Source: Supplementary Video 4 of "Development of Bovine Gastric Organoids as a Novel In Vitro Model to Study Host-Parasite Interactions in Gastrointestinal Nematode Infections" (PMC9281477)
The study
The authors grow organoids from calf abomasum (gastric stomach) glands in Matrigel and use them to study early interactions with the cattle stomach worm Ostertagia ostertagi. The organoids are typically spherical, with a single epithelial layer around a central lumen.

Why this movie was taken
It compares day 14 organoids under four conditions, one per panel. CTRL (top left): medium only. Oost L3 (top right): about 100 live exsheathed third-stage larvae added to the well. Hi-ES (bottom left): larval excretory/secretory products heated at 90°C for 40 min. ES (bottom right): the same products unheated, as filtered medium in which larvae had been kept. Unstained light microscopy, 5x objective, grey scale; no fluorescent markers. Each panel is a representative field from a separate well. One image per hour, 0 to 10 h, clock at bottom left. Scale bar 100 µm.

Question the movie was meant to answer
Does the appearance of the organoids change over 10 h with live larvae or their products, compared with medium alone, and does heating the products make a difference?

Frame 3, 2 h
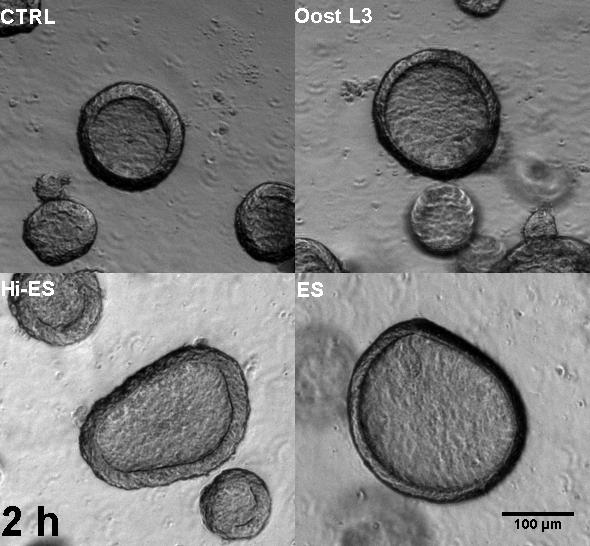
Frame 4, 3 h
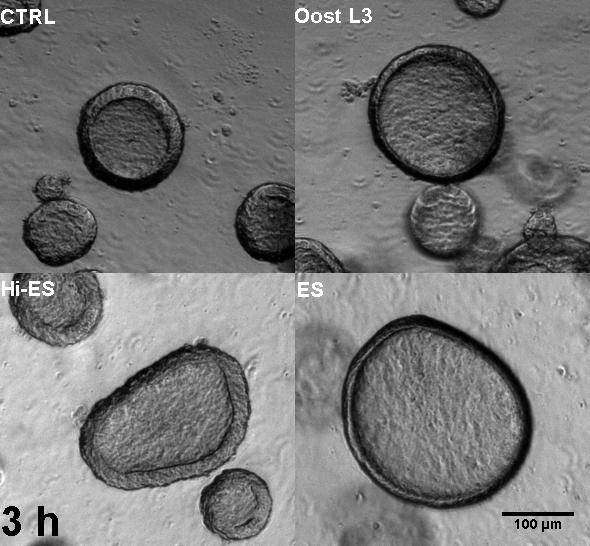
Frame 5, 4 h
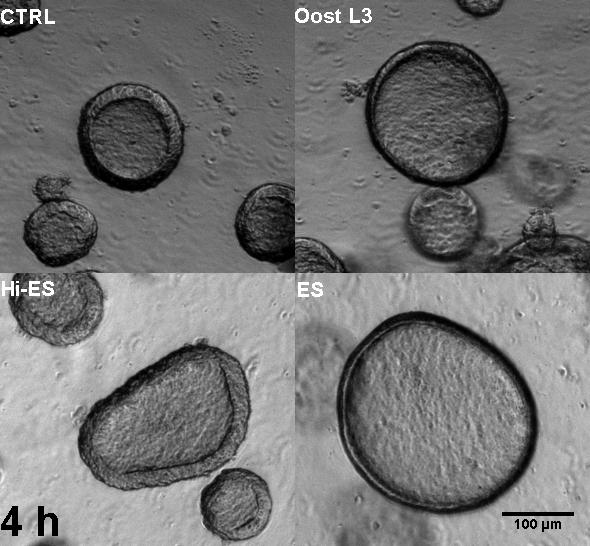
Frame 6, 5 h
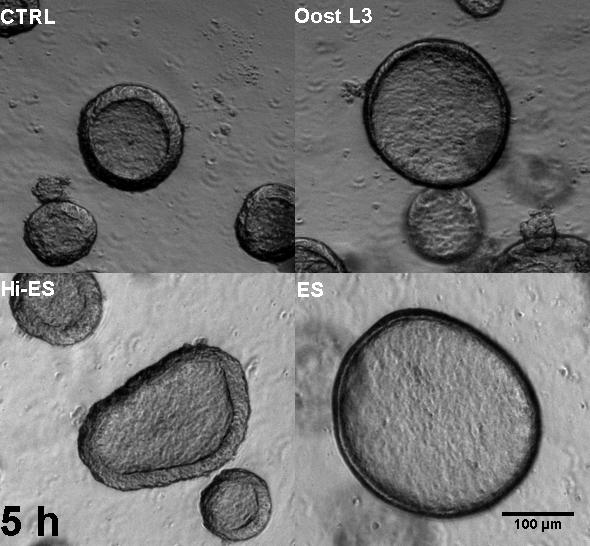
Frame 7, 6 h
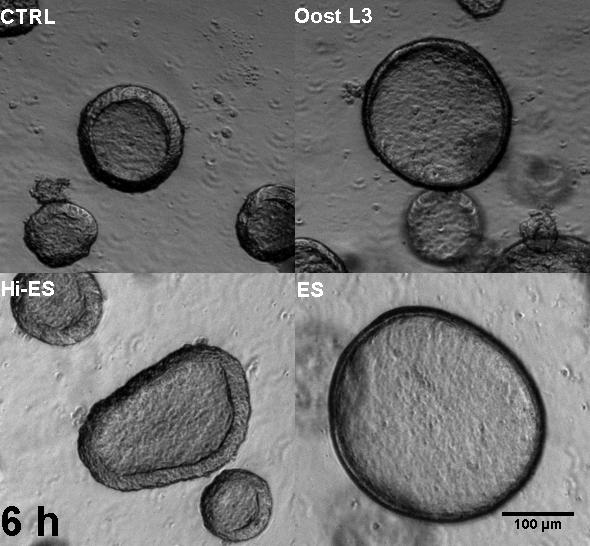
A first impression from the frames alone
Nearly constant wall speed implies that each stretched cell passes more fluid. Seen: after 1 h the ES diameter grows almost linearly, with wall advance falling only slightly from about 6-7 to 4.5-5 µm per hour. Inference: net fluid entry per unit area is nearly steady while surface roughly doubles. If cell number is unchanged, net transport per cell must rise, perhaps by roughly half or more. Transport fixed per cell would make wall speed fall about in proportion to surface area. Stretch-gated calcium or ATP signalling, recruitment of transporters, or progressive yielding of wall and gel could produce this. It would be a positive link between stretch and secretion.

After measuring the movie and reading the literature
Steady filling, not stretch-boosted pumping, explains the swelling
One cow-stomach organoid swelling in worm secretions gained nearly the same estimated volume every hour while its wall slowed by about a third, so the movie does not support the idea that stretched cells pump much more fluid.

Cell number, depth and fluid flux were not measured in these movies, and no stretch or transport block was applied. Transport per cell is therefore untested. What can be tested is whether growth has the constant wall speed from which the first reader inferred it. It does not.

The main movie holds one measurable organoid treated with worm secretions. Its radius grew from 117 to 171 µm between 1 and 10 h and its projected area doubled. Wall advance fell from about 7.4 to 4.5 µm per hour; thirds of the period averaged 7.1, 5.6 and 5.1. Constant speed lies outside the fitted interval, although the same fit recovers a synthetic constant-speed series. All eight caliper directions slowed.

Treated as a sphere, the organoid's volume rose almost linearly (R2 0.999). Hourly gain increased 15% between early and late thirds, whereas constant flux per area predicts 62%. The simplest account is a roughly constant inflow spread over a growing surface. Some results go against that: under a perfect sphere, exactly constant volume gain is also outside the interval, and linear area fits slightly better. The remaining rise disappears if depth grows slightly less than width, which one focal plane cannot show.

Two larva-exposed organoids give no support for constant speed. The one in the main movie slows from 4.3 to under 1 px per hour. The one in Video 3 slows from 21 to 15 px per hour over 1-5 h, then to 3-7. Its estimated volume gain did rise by a third in that early phase, so weak, transient enhancement is not excluded; a slowly building stimulus would look the same. Video 2 was not testable. The untreated organoid shrank to 92%, as in the published control curve.

The paper already plots hourly area for 25 organoids per condition (Fig. 9E). The secretion-treated mean bends over at about 171%, while the displayed organoid reaches 217% and is unusually vigorous. Converted approximately to volume, mean inflow peaks at 2-3 h and reaches about zero by 10 h. Steady filling thus describes this organoid, not the population, and the population speaks more strongly still against stretch-enhanced transport. The authors suggest an osmotic shift; nothing I read argues from stretch.

Kidney epithelium pumps less against higher pressure (PMC9050750), and a review describes stretch-induced leak as negative feedback (PMC13571819). Neither tests this system, but both make slowing unsurprising.

Conclusion: the swelling is real and published; its nearly constant speed was over-read from stills, and no link from stretch to secretion is supported.

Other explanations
1. Constant flux per area, so strongly raised transport per cell (first reader). For: radius looks nearly straight by eye. Against: n=0 excluded in 1 of 1 ES organoid and in both larva organoids; predicted 62% rise, found 15%. About 3%.
2. Weak or partial stretch enhancement. For: n about 1.4 under a sphere; Video 3 volume rate up 34% from 1-2 h to 4-5 h with n = 0.98. Against: needs a true sphere; Video 3 then slows abruptly; the larva panel falls from 0.26 to 0.065 of starting volume per hour; Fig. 9E mean falls. A slowly building stimulus or recruitment of cells looks identical. About 10%.
3. Inflow limited by back-pressure, leak or gel. For: plateau in the larva panel, late Video 3 and Fig. 9B/E means. Against: this ES organoid has no plateau by 10 h. About 7% as the main factor here, more likely in the population; pressure was not measured.
4. Cell division. For: Ki67-positive cells in untreated organoids (text). Against: CTRL does not grow in 10 h, wall thins, nuclei are further apart after larvae (Fig. 9C; not ES-treated). About 3%.
5. Imaging or display artefact. Against: CTRL shrinks, bar constant. About 2%.

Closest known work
Nearest: PMC9281477 (opened), the same organoids; reports ballooning and area against time, not volume kinetics. All that is left as new is arithmetic on one organoid's outline.
PMC9050750 (opened, passages): kidney epithelial pumps whose flux falls with opposing pressure. Same question of flux under load, opposite sign to the first reader's claim, different tissue.
PMC13571819 (opened, passages): review of lumen biophysics; several mechanisms give the same large lumen and stretched wall; stretch-induced leak as negative feedback; mechanosensitive control of transporters called unanswered.
PMC10937908, PMC9171199, PMC8597987 (abstracts only): swelling as readout of secretion, and Heligmosomoides products inducing spheroid growth.
Eight searches found no direct test of stretch-enhanced secretion in organoids (one lead).

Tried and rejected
Luminal-edge trace jumped between wall features and was discarded. Early bootstrap was centred on n=2 and so did not test it; replaced by one centred on the fit. Background registration failed after 4 h as the organoid entered the window. Video 3: the control trace took a wrong edge at 0-3 h and the larva trace dipped at 10 h; only larva frames 0-8 h, agreeing within about 2% by a second method, are used. Video 2 not measurable. Out-of-focus ES neighbours not measurable.

